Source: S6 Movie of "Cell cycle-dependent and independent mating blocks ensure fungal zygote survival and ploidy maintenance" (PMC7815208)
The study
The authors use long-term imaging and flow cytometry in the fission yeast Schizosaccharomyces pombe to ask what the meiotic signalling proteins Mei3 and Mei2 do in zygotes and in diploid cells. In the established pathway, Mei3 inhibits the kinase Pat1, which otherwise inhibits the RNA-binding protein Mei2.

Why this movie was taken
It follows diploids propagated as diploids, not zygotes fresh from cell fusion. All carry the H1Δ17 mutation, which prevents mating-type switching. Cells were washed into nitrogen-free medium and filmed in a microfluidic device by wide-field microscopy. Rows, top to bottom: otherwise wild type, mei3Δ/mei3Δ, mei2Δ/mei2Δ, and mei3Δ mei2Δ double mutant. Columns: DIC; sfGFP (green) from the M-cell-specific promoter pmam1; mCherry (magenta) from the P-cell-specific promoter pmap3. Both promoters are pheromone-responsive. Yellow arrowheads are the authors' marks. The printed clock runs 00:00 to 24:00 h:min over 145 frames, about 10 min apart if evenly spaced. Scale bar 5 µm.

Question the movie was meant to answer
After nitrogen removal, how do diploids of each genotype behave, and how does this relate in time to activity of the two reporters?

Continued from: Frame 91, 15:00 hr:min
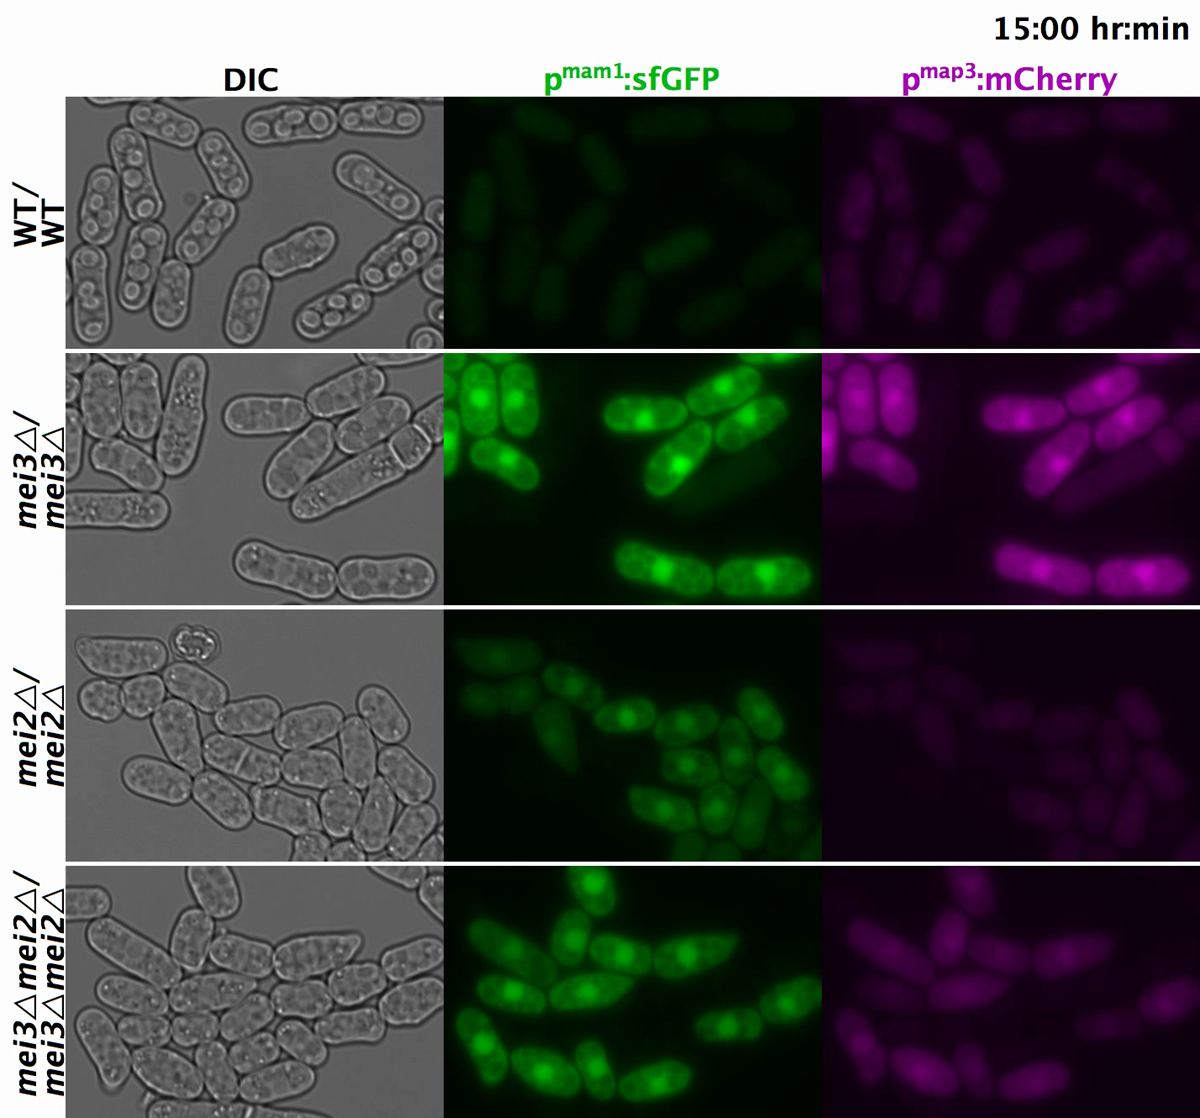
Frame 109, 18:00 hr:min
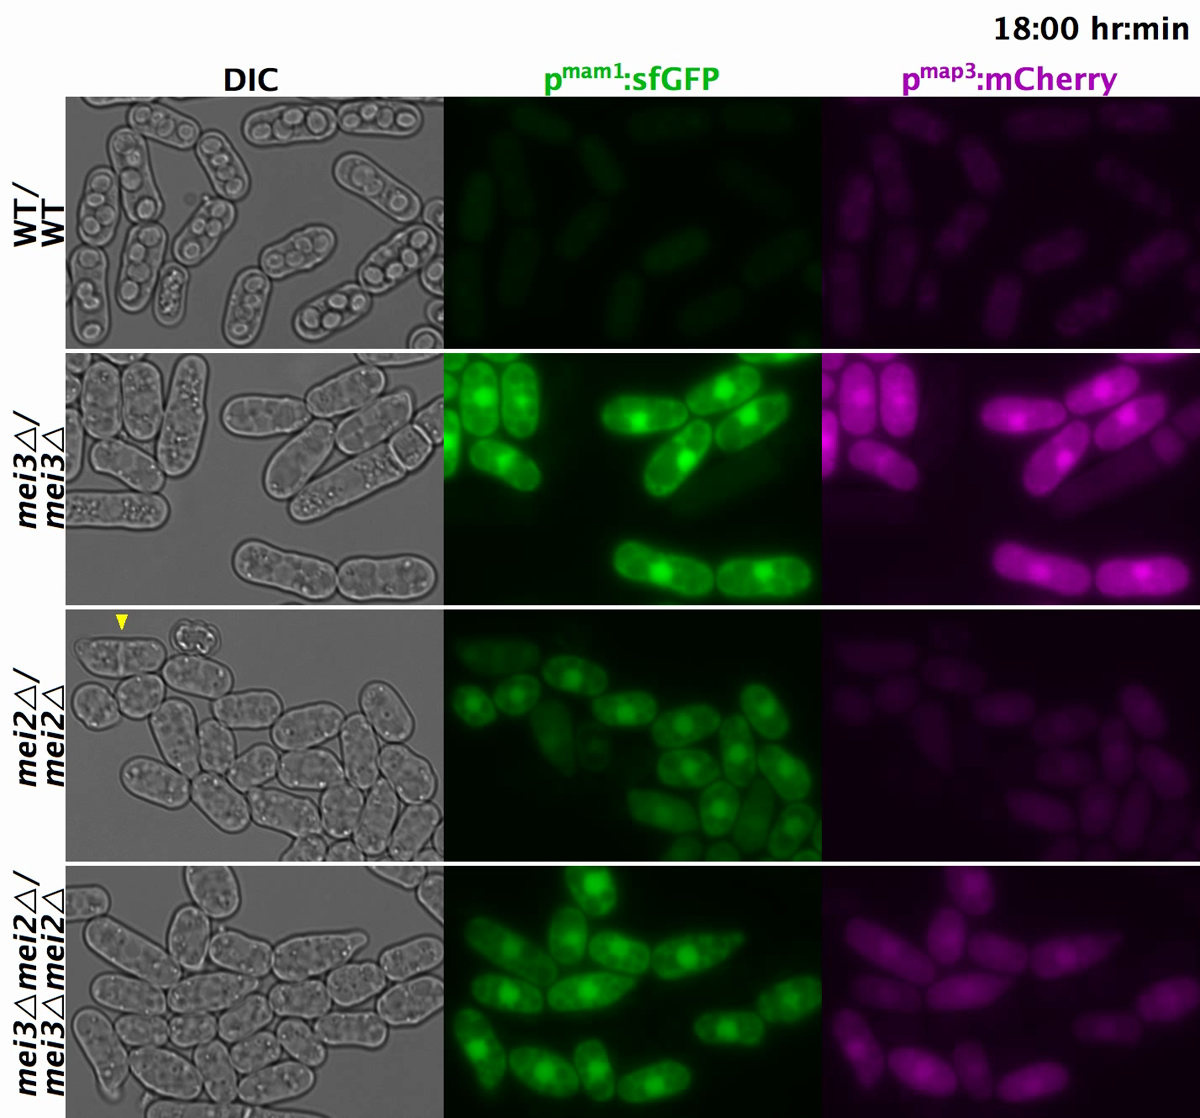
Wild-type sporulation is nearly complete: the lagging member of the late pair now contains clear spores. One neighbour instead turns granular and shrinks abruptly at about 15:20–15:30, losing its sfGFP while some mCherry remains in the remnant, so it apparently died without forming recognisable spores.

The mutants show two different states. mei3Δ cells stay uninucleate and undivided, with sfGFP near plateau and mCherry still climbing. Most remain blunt, but one pushes out a small pointed tip from about 16:30, probably a weak or late mating projection. Responding double-mutant cells show no new septum, and several extend their tapered ends into narrow, sometimes hooked tips, which strengthens the mating-projection reading; the silent ones stay rounded.

mei2Δ cells continue dividing. The silent cell septated at 15:00 has separated and one daughter is turning on pmam1. The arrowed cell, septated by 18:00, is one of the two that grew tapered tips at about 06:30, so a cell that has polarised for mating can go back to dividing. Its sfGFP had been flat for some ten hours. The earlier round daughters brighten about twofold, again linking stronger pmam1 activity to the period after division. Mei3, still present here, might promote cell-cycle entry without Mei2, but slow starvation arrest is equally possible.

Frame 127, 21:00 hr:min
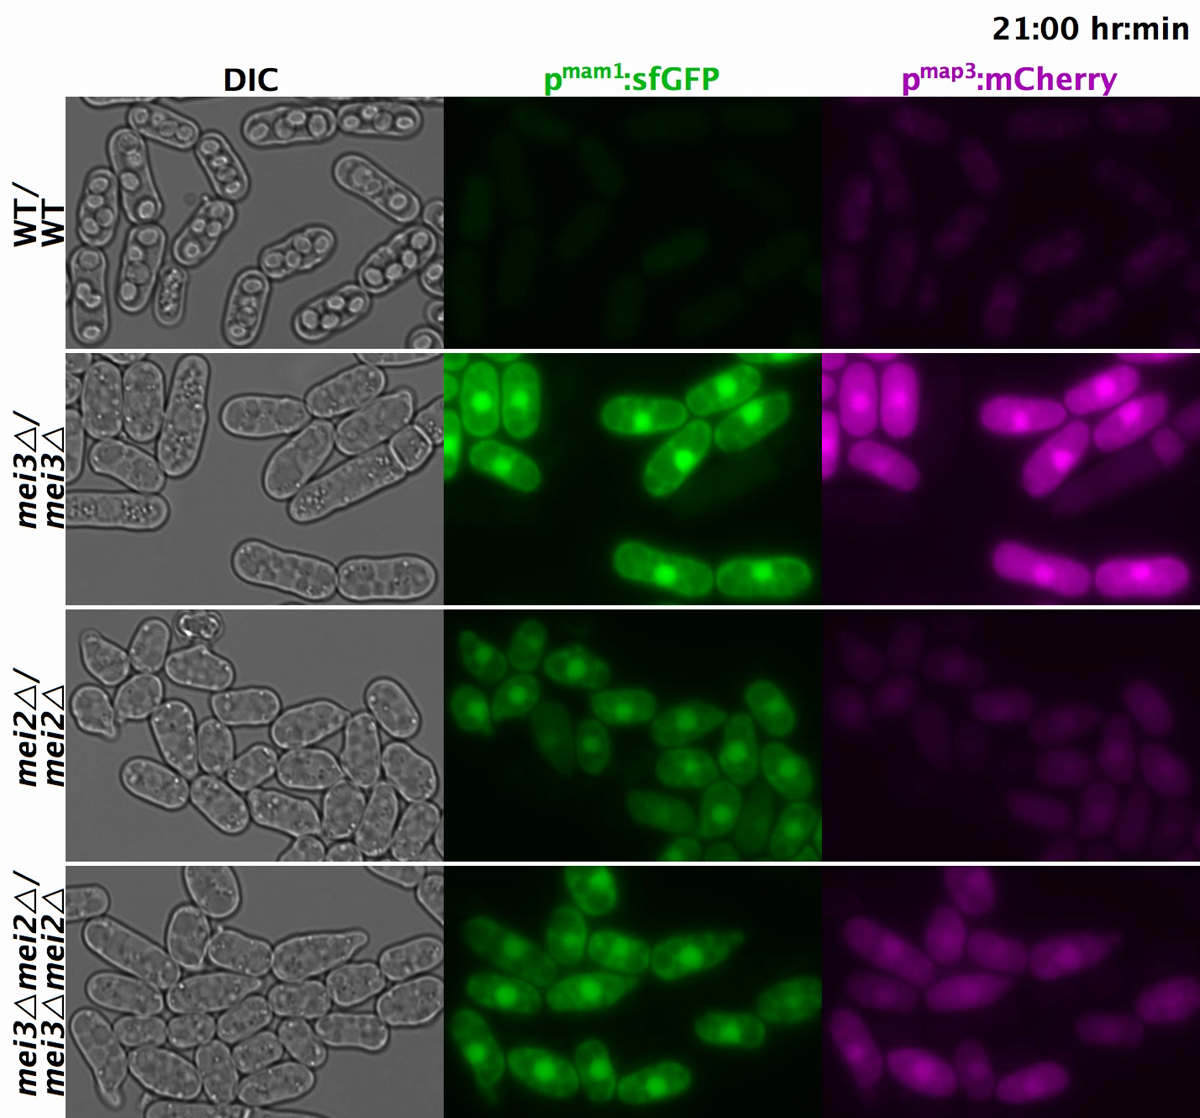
The mei2Δ diploids show that division and a mating-like response can follow each other in one lineage. The arrowed cell's septum splits and its daughters pivot apart by about 19:00; one inherits the mother's old tapered tip. Over the next two hours both nearly double in sfGFP, with signal concentrating in the nucleus, after a mother whose signal had been flat and diffuse. One of the earlier round daughters pushes out a pointed tip from about 19:00, and the cell beside the lysed remnant bulges to a point on the side facing it. These are probably mating projections, so Mei2 is not needed for pheromone-type polarised growth, even with mCherry far below the mei3Δ level. No pair fuses.

The double mutant keeps its projections but again builds no septum, in responding or silent cells. This fits Mei3 promoting cell-cycle entry independently of Mei2, although one field does not exclude late starvation divisions.

mei3Δ cells stay undivided, with sfGFP high and mCherry still edging upward. The single small tip persists and the others are blunt, so projection growth here is weak rather than absent; Mei2 might restrain it, or it may simply be late. Wild-type asci are unchanged, consistent with having reached a stable endpoint.

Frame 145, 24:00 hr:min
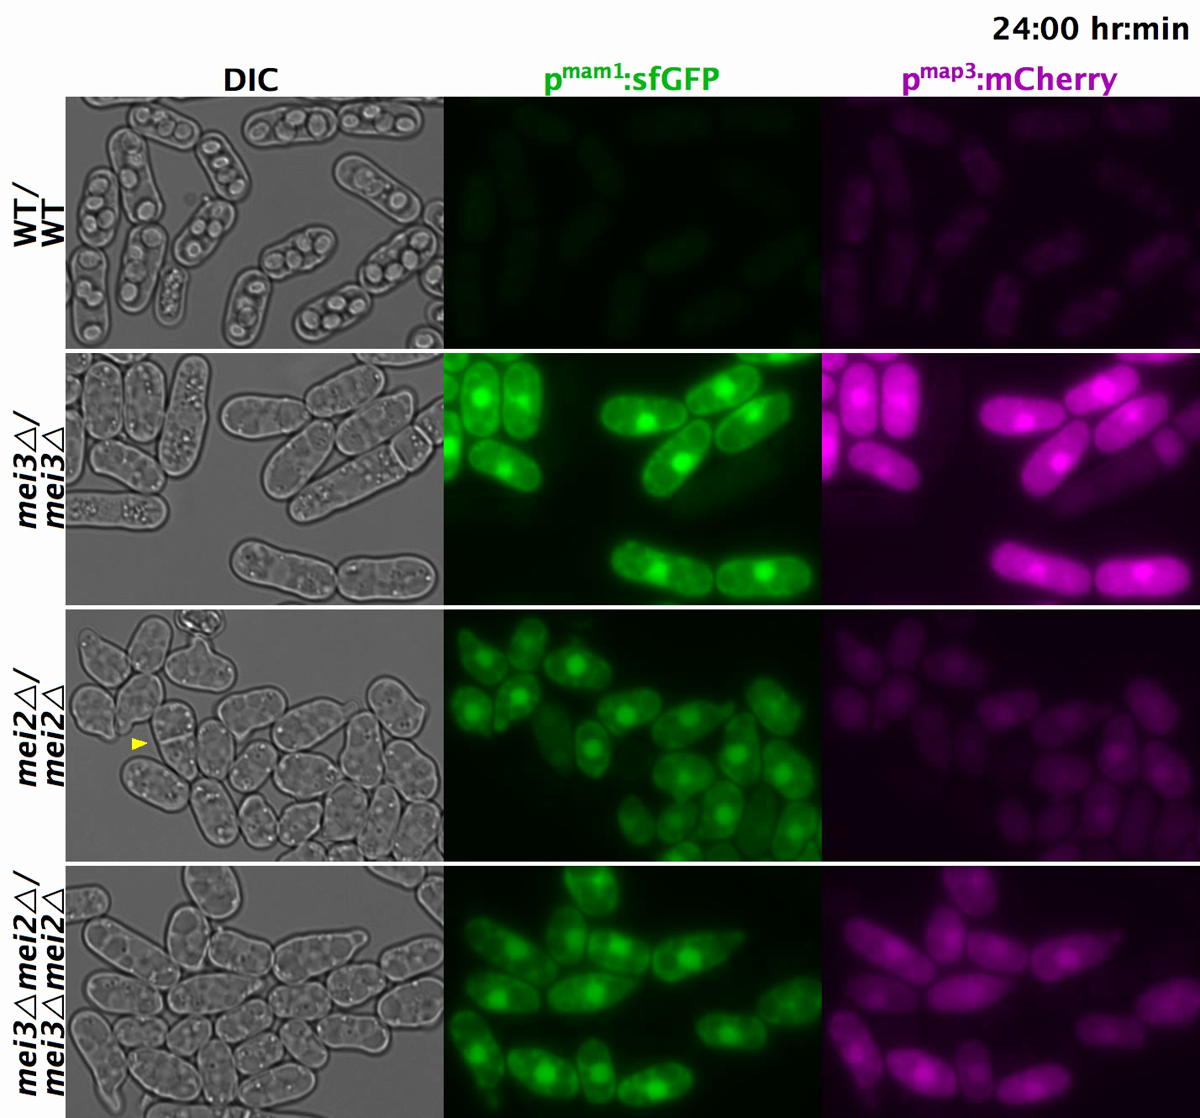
The mei2Δ diploids are still cycling a day after nitrogen removal, while their neighbours keep shaping mating projections. One arrowed cell divides between about 22:00 and 23:00 and leaves two short daughters; another, the second of the cells that tapered at about 06:30, builds a septum by 23:30. Both are dimmer than their neighbours: the first lost sfGFP and its nuclear peak before dividing, and the second had stayed flat and dim. Brighter, uninucleate cells sharpen tapered tips or push out new ones. This fits division and pheromone-driven polarisation alternating: CDK phosphorylation inhibits Ste11, confining the programme to G1 cells (PMC5760542). In the study's zygote movies, mei2Δ zygotes that enter S phase largely divide, whereas those that stay in G1 grow projections.

The double mutant keeps its projections, with sfGFP steady, mCherry still rising and no new septum. Nine or so of its cells remain silent for both reporters, undivided and without projections. This again suggests Mei3 can drive G1 exit without Mei2, though DNA content is not shown here.

mei3Δ cells stay undivided, with sfGFP at plateau and mCherry still creeping upward; all but one of the clear responders are blunt. Only wild type, whose asci are unchanged, has sporulated; no pair has fused.

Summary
Nitrogen loss takes these diploids out of the vegetative cycle. Known signalling through Ste11 and pheromone then induces Mei3, which inhibits Pat1 and frees Mei2 for meiosis. All four genotypes first divided into short daughters, mostly by 03:00–07:00, and turned on pmam1: wild type and mei3Δ from about 01:30, the other two from about 03:30–04:30. Wild-type cells ran a transient programme. sfGFP faded from about 04:30 in early responders, spores appeared from about 10:30, and nearly all cells were unfused asci by 18:00. Responding mei3Δ cells stayed uninucleate, undivided and mostly blunt, one growing a small tip from about 16:30; sfGFP neared plateau after about 17:00 while mCherry still rose at 24:00. mei2Δ cells kept dividing, with septa as late as 23:30, and grew probable mating projections, two from about 06:30 and more after 18:00. Double-mutant cells finished their last visible division by about 13:00. About 13 kept both reporters on, several extending projections; about nine, mostly daughters of the latest divisions, never responded. No mutant sporulated and no pair fused.

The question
The movie answers the descriptive question clearly and the mechanistic one partly. Wild type shuts down pmam1 before sporulating (06:00, 12:00, 18:00). mei3Δ and responding double-mutant cells stall with both reporters sustained (12:00–24:00), the double mutant with projections. mei2Δ cells alternate between states: the arrowed cell at 18:00 had tapered at about 06:30, held flat sfGFP for some ten hours, divided, and its daughters nearly doubled in sfGFP by 21:00. Repeated late division without Mei2, absent from the double mutant, suggests Mei3 promotes cell-cycle entry independently of Mei2. The study's zygote movies agree, showing S-phase foci in mei2Δ but not in mei3Δ or double-mutant zygotes. One field per genotype and no DNA measurement leave it unproven in diploids; flow cytometry would help.

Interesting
Mei3Δ cells have the strongest reporters yet grow only one small tip, whereas both strains lacking Mei2 form clear projections. Mei2 may restrain mating-type polarisation, but Pat1 should hold Mei2 inactive without Mei3, and another mei3Δ diploid movie of the study has a marked projection. I am moderately confident of the difference in degree, not of the cause. Restoring Mei2 to the double mutant while imaging active Cdc42 would test it.

mCherry ranks mei3Δ, double mutant, mei2Δ from high to low, and sfGFP differs less; the brightest mei2Δ cells still exceed wild type late on. Mei2 may support pmap3 output or protein synthesis, while division and Mei3-driven cycling may lower it in mei2Δ. Moderate confidence, since onset also differs. Measuring map3 mRNA and reporter turnover in tracked, undivided cells would separate these.

Wild-type sfGFP falls by well over half without dilution by division, while mCherry persists, turning patchy from about 12:00 as spores form. The cells may degrade their cytoplasm during sporulation, with mCherry resisting vacuolar proteases, though spores could also simply partition it. Bleaching is less likely, because sfGFP keeps rising in mei3Δ cells. Moderate confidence. Autophagy mutants and a vacuole marker would test this.

